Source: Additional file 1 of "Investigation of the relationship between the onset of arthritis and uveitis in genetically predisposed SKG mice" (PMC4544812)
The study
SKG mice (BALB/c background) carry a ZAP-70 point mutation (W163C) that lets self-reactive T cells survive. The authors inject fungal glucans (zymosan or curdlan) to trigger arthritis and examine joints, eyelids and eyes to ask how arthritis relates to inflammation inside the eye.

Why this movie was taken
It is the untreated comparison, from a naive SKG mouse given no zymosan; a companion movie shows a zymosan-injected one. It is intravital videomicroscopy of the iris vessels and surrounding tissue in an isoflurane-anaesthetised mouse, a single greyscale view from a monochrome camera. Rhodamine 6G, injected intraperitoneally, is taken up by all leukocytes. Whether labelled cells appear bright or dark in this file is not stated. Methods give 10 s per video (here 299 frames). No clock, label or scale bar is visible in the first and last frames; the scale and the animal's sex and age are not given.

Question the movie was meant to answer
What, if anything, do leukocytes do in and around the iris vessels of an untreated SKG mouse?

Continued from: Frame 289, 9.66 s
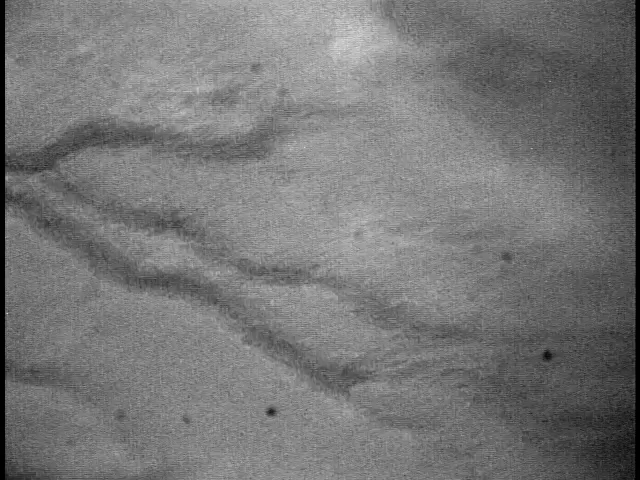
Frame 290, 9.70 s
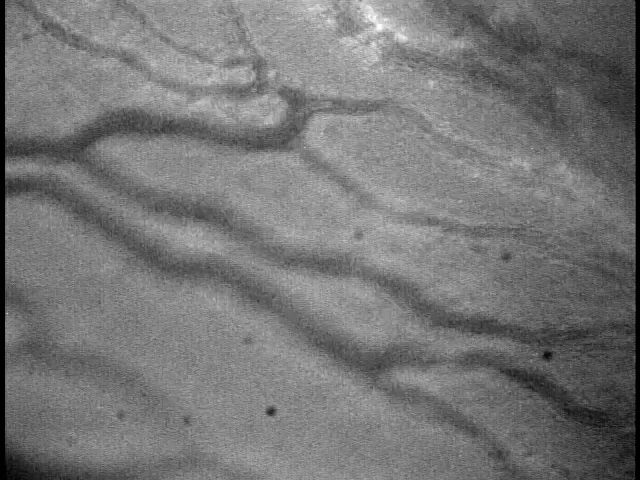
The iris is still being carried outward by its excursion, and its vessels remain open and blood-filled along their visible lengths. Every fork moves together by about one and a half large-vessel widths within 0.03 s, far too fast and uniform for smooth muscle to be changing vessel calibre; a breath remains the likelier driver. The apparent breaks in the middle vessel at 9.66 s close at once, so they were blur rather than plasma gaps or stalled flow. Several fine twigs come into focus and join the upper junction, as in earlier excursions.

The upper and middle vessels now clearly share one trunk, while the lower feeder runs beside it as a separate vessel. Two such frames show no flow, but until this excursion blood ran outward along all three, so the shared trunk dividing in two looks like a second arterial tree and not a pair of joining venules.

No labelled leukocyte stands out along the endothelium or in the stroma, although motion and softness could hide small or faint cells.

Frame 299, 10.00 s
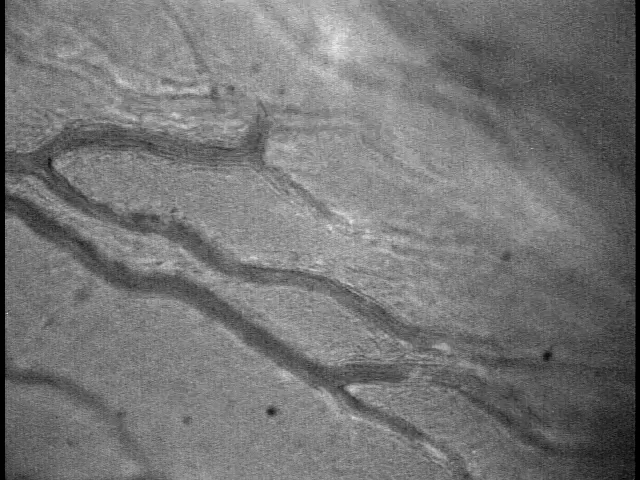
Blood carries two probable labelled leukocytes outward through the iris as the tissue recoils, and neither settles. One bright body follows the lower edge of the middle vessel from 9.80 s, moving away from the shared trunk and covering about three vessel widths between 9.87 and 10.00 s, even as the iris slides the other way. Another moves away from the lower fork along its right-hand branch until it fades near 9.93 s. The first keeps about the pace of the blood column, and both are far too fast for typical rolling.

These courses repeat the outward flow seen in all the large vessels, which makes them arteriolar feeders; the upper vessel's lanes, which return by 9.87 s with focus, do not change that.

This untreated SKG mouse thus shows passing leukocytes, with no established rolling, firm adhesion or emigration. Ten seconds, in vessels that all appear to carry blood outward, cannot exclude interactions in venules out of view.

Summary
The iris vessels of this untreated SKG mouse carry blood outward from two trunks into ever smaller branches, and leukocytes travel with it. Streaks in the blood column run away from the trunks in the upper, middle and lower vessels and in their branches between excursions throughout the movie, roughly 15-30 vessel widths a second, and nearly every bright feature that can be followed inside them goes the same way. Clear cells pass through the lower fork (0.2-0.7 and 4.90-5.07 s), along the upper vessel and round its junction (1.44-1.81 and 4.56-4.73 s), down the descending branch (2.68-3.6 s), and along the middle vessel (9.80-10.00 s). Another follows a fine perfused channel across the middle vessel (5.57-6.88 s).

The whole network shifts slightly near 1.9 s and makes seven larger excursions, peaking near 2.6, 3.5, 4.4, 5.4, 6.6, 8.0 and 9.7 s, most likely with breathing. Fine twigs appear and vanish with focus, and vessels look broken when blurred, yet blood fills them again in neighbouring frames. I found no lasting change in calibre, stalled flow, or gathering of leukocytes along the endothelium or in the stroma.

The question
Partly answered. Labelled leukocytes pass through the iris, and I could not establish rolling, firm adhesion or emigration. The best evidence is the tracks above, which keep moving with the blood, and the lack of any bright round cell held at a wall. The bright patch at the descending branch's bend stays with the tissue but vanishes with focus, favouring refractile tissue. The best candidate for wall contact is a body at the upper vessel's edge that slows to about a third of the blood's speed at 5.74-6.07 s, but it never stops.

The comparison has a limit. In the zymosan-injected companion movie, large, brightly labelled cells stay or creep along two vessels, while none is held in a neighbouring vessel whose blood flows the opposite way. Adhesion elsewhere is largely confined to venules (PMC5438556). The naive field shows only outward-flowing, probably arteriolar vessels, apart from one out-of-focus vessel whose direction I could not read, so its quiet walls do not show that naive venules are quiet. Ten seconds is also too short to show firm adhesion, and one naive animal without a wild-type comparison cannot show what the mutation does.

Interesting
The two movies may compare different vessel types. Part of the contrast between naive and zymosan-injected eyes could therefore reflect arteriole against venule. I am confident of the flow directions here and fairly confident of those in the companion; filming identified venules in both groups would decide.

A leukocyte crosses the middle vessel in a channel barely visible as a dark line (5.57-6.88 s). Single-file specks run along the same line throughout the movie, so it is probably a capillary-sized branch of the lower vessel. I am confident it is perfused and less sure where it begins; a fluorescent plasma tracer and depth-resolved imaging would show its origin.

Excursions grow further apart, from about 0.9 to 1.7 s, but the first 2.5 s contains no comparable one, so this is not a simple steady slowing. The companion's come about every 1.5 s. Mice breathe about 80-90 times a minute under light isoflurane and 40-45 under deep isoflurane (PMC10769950), so both movies fit breathing. Changing depth of anaesthesia is only a guess; recording respiration and blood pressure alongside would test it.

